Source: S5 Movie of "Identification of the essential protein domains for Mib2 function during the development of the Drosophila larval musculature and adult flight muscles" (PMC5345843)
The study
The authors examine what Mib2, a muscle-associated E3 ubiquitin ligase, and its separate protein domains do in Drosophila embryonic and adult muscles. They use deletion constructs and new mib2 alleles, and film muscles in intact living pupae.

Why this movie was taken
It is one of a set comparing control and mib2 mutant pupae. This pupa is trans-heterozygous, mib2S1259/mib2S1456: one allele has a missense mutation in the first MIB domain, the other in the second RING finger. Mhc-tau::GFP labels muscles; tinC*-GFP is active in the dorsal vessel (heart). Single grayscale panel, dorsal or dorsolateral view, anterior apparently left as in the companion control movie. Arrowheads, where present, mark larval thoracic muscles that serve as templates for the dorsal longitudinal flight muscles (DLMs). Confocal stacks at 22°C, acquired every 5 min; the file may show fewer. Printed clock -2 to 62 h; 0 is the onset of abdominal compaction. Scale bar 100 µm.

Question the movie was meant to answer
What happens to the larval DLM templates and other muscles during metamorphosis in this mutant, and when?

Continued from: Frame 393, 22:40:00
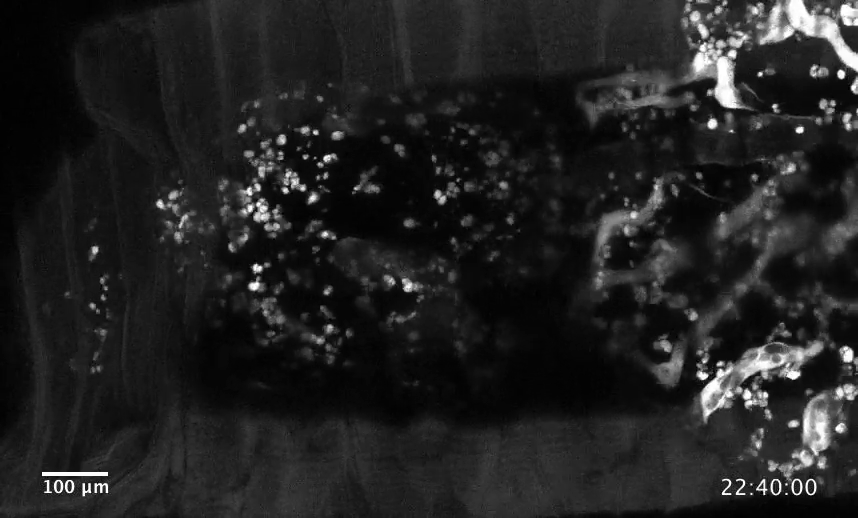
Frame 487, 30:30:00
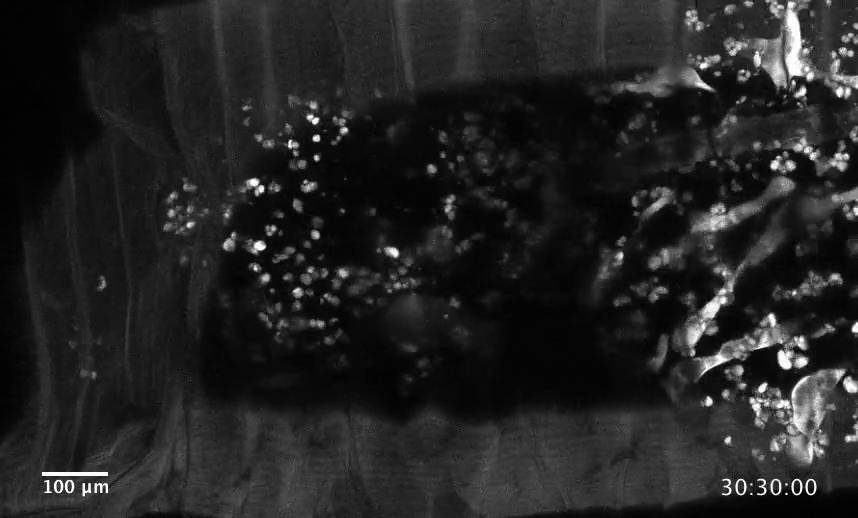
The clearer flight-muscle band disintegrates. It is still a smooth, band-like mass at 26:40, fades by 28:00, mainly from its rear, and cannot be followed by 29:10. From about 29:40 a rounded mass appears near where its rear end lay and is distinct by 30:30; it may be a contracted remnant, although the companion control shows a mass in a comparable place behind intact DLMs. In that control the DLMs remain broad, bright blocks throughout these hours, so the loss here fits failed maintenance with impaired Mib2 after splitting and compaction began normally. One pupa and uncertain depth still limit the inference.

A dim, rounded mass more lateral on the same side becomes clearer from 26:40. Both are visible then, so it is not the band displaced. The control shows a similar mass lateral to its DLMs, so this is probably another developing flight muscle.

In the abdomen, the foremost fibre beside the heart thins progressively from 24:00 and is mostly a short remnant among rounded bodies by 30:30, probably late larval muscle breakdown. Across the midline, a forked fibre loses its branches. Neighbouring oblique fibres persist, so loss remains selective.

The dorsal vessel's walls become clearer, supporting its earlier identification. Few bodies remain headward of the waist.

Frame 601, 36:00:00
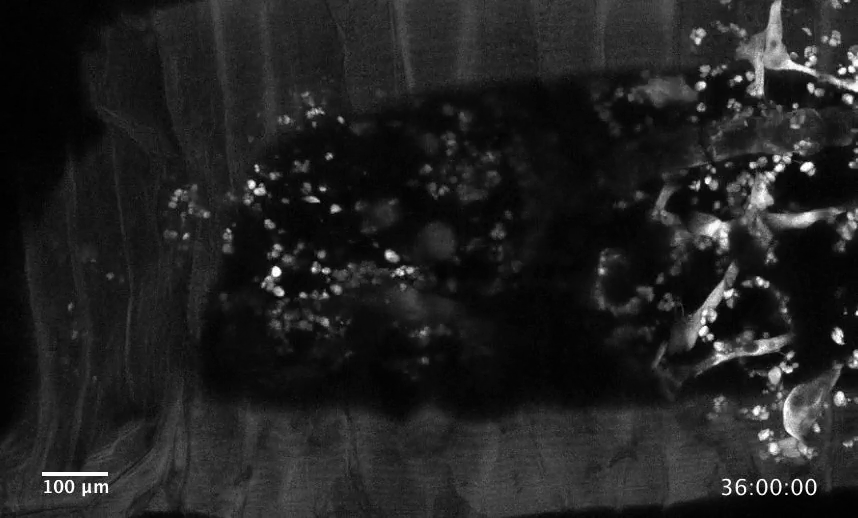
The DLM territory now holds only rounded masses. Two, each about 50-55 µm wide, are distinct by 33:40 between the labelled dorsoventral flight muscles (DVMs) and the midline: the rear one was already present, while the front one emerged from about 32:00. The authors mark both with asterisks at 35:00. In the companion mutant movies such marks show where DLM templates disintegrate, so these are probably rounded template remnants, though other muscle or debris seen end-on could look alike. The companion control has labelled, elongated DLM blocks at this clock, which argues against normal compaction and favours failed flight-muscle maintenance with impaired Mib2. The label also identifies the dim lateral mass as developing DVMs.

The abdomen loses more larval fibres. One oblique fibre, narrowed at its middle and covered with rounded bodies, is still continuous at 33:40 but separated by 35:00. Its anchored half keeps a tapered free tip, while the other becomes a short, branched remnant near the heart. Across the midline, a pointed fibre rounds into a dim oval by about 32:00. Persistent muscles normally atrophy in early metamorphosis (PMC4855724), so thinning is expected; whether severing is cannot be told here. Some bodies line up in arcs around dark spaces, perhaps on the surfaces of unlabelled fat body cells.

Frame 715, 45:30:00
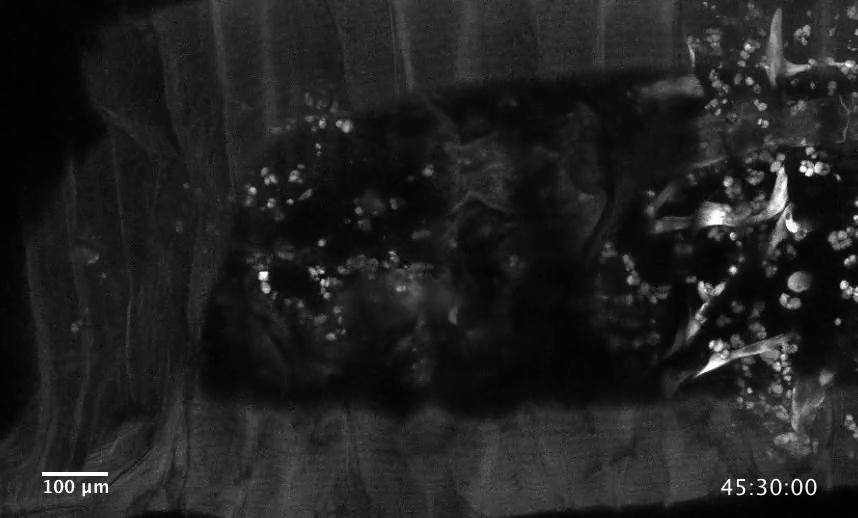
The dorsal thorax loses its rounded template-like masses at different paces. Both can still be made out at 37:40. The rear one flattens and dims from about 39:00 and cannot be followed after 42:20. The front one shrinks to a faint disc roughly 40 µm wide, edged by small bright bodies, and what is probably the same remnant is still there at 45:00. The bodies could be haemocytes removing it, though no marker shows engulfment. No parallel flight-muscle fibres replace the masses near the midline, while the DVM region keeps a diffuse, faintly streaked signal. In the companion control, broad muscle blocks occupy the DLM territory at this clock. Failed template maintenance with impaired Mib2 therefore becomes likelier, although folds appearing from 42:20, probably maturing epidermis or cuticle, may partly obscure deeper muscle.

In the abdomen, larval fibres keep being lost piecemeal. Beside the heart, one arm of a crossed fibre pair shortens from over 100 µm to a compact crescent about 30-40 µm long, with its final collapse after 43:30, suggesting lost anchorage and retraction. The severed oblique fibre thins to a sliver, and the lateral oval muscle mass collapses after 42:20. Neighbouring fibres remain taut, so breakdown is still selective, and the heart's outline persists.

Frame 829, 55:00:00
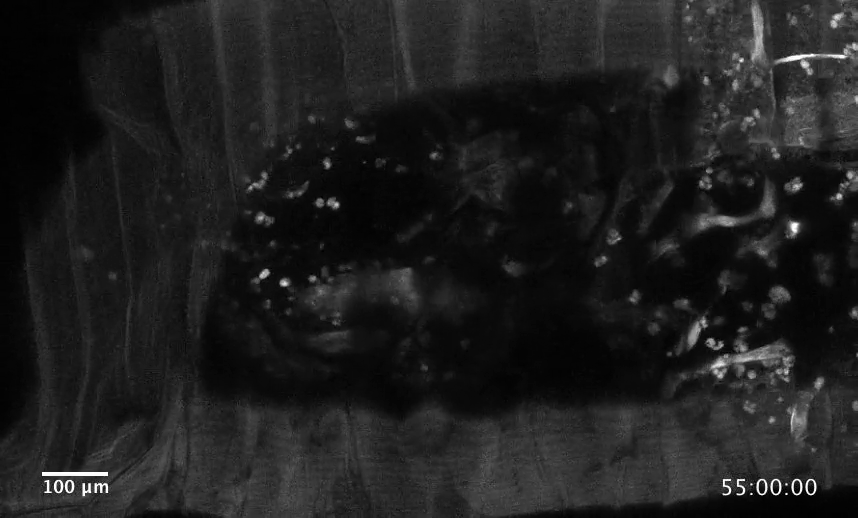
The flight-muscle region that persists now gains structure while the template territory stays empty. In the area labelled DVM, the diffuse signal sharpens by about 50:20-51:50 into a streaked, blunt-ended block roughly 170 µm long, with a second tapered band beside it. These are probably DVMs assembling; in normal pupae DVMs form from myoblasts without larval templates (PMC3759402). No comparable DLM bundle appears near the midline, whereas the companion control has broad DLM blocks at this clock. This favours a defect centred on template survival, though depth and the single animal limit it.

In the abdomen, the bright larval fibre beside the heart thins and dims from about 50:20 into a smooth, curved strand, so it is no longer taut. The arm beside the small bright crescent is still plain at 47:00, dims from about 50:00 and is a ragged remnant by 53:00-54:00, while the crescent rounds into a compact, persistent bright body. The severed oblique fibre also shrinks. Rounded bodies become sparser and dimmer, consistent with late debris clearance. A grainy texture over and beside the heart may be maturing epidermis or cuticle.

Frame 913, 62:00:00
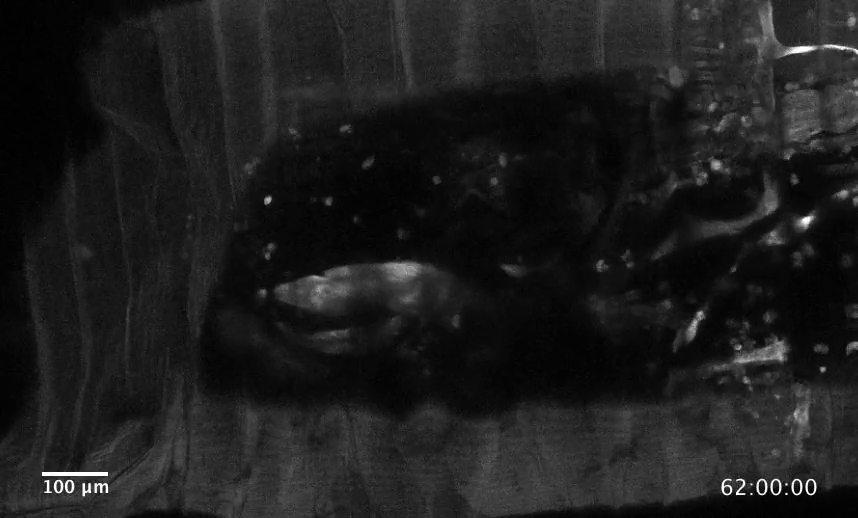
The surviving flight-muscle region keeps building while the DLM territory stays empty. In the area the authors labelled DVM, the streaked mass brightens by roughly half between about 55:30 and 61:30, while the empty DLM territory beside it stays dark. Its visible length grows from roughly 190 to 280 µm, with a sharper, tapered anterior end and a distinct band alongside. This probably reflects rising Mhc-promoter activity and growth of DVM fibres, though movement toward the imaged depth could contribute. No comparable bundle appears nearer the midline, where the companion control has broad DLM blocks, so failure is selective; this movie alone cannot separate template death from failed growth or exclude hidden DLMs.

The adult abdomen begins to build muscle as well. From about 57:20 a row of short, parallel, lengthwise strands, some 15 µm apart, appears dorsally beside the heart. The control forms similar but stronger rows, so these are probably adult dorsal abdominal muscles. New muscle formation is thus not generally blocked in this mutant.

Rounded bodies become fewer in the thorax and anterior abdomen, consistent with late clearance of muscle debris. The curved abdominal fibre persists, as does the tapered one across the midline, so larval muscle loss remains incomplete.

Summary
Metamorphosis dismantles most larval muscles, while spared thoracic fibres normally recruit myoblasts, split and become DLMs. Before 0 h, this mutant still has a nearly continuous, anchored larval abdominal musculature. Probably driven by its contraction, the abdomen compacts abruptly around 0 to 00:10, exposing the thorax and, headward of a narrow waist, what is probably the everted head. By 03:10, three DLM templates on one side and one on the other lie intact, while anterior abdominal fibres detach and fragment. Rounded bodies, probably debris and haemocytes engulfing it, fill the thorax.

The middle template splits lengthwise between about 05:00 and 09:00, and the templates then merge visually and shorten between 13 and 17 h, much as in the control. The remaining band disintegrates between about 27 and 29 h. Two rounded, template-like masses follow; one fades by about 42 h, the other lingers as a small remnant to about 45 h. Abdominal breakdown spreads selectively until about 11 h, then continues piecemeal; some fibres remain at 62 h. In the labelled DVM region, streaked muscle sharpens from about 50 h and brightens to 62 h, and rows of short strands, probably adult abdominal muscles, appear from about 57 h. No recognisable DLM bundle forms.

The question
The movie answers much of this. The DLM templates survive early larval muscle destruction, at least one splits, and they shorten on schedule, so early DLM formation begins. They fail at about 27-29 h, when the companion control (S2) keeps broad DLM blocks. By the authors' captions, templates are lost at about 14-18 h in mib2S1259 homozygotes and 30-35 h in mib2S1456 homozygotes, so this pupa resembles the later loss more. Most early abdominal muscle loss resembles normal metamorphosis, and DVMs and probably adult abdominal muscles still form. One pupa per genotype, filmed with uncertain depth, cannot by itself prove Mib2 dependence, distinguish death from failed growth, or separate the two alleles' effects.

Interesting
1. Splitting succeeds but the compacted DLMs are not maintained. In normal pupae, tension builds while flight myotubes compact (PMC6453563), so Mib2 may matter when muscles come under load. Confidence is moderate for the order of events and low for the cause. Image tendon, nuclear, sarcomere and caspase reporters together, and cut tendons in mutants and controls.

2. DVMs appear while the DLM territory stays empty. In other work, ablating templates still allows some DLMs to form from myoblasts, so myoblast recruitment or later DLM maintenance might also be impaired here. Confidence is low, because deep DLMs could be missed. Track labelled myoblasts, section late pupae, and compare template ablation in controls with template-specific Mib2 rescue.

3. Neighbouring abdominal fibres differ in fate by many hours. Some detach and ball up, others fragment in place, and some persist to 62 h. Part of this is the known difference between doomed external and persistent internal oblique muscles (PMC4855724). The late severing of individual oblique fibres is less expected; whether it reflects impaired Mib2 is a guess. Compare identified fibres with several controls, with nuclear and haemocyte reporters.

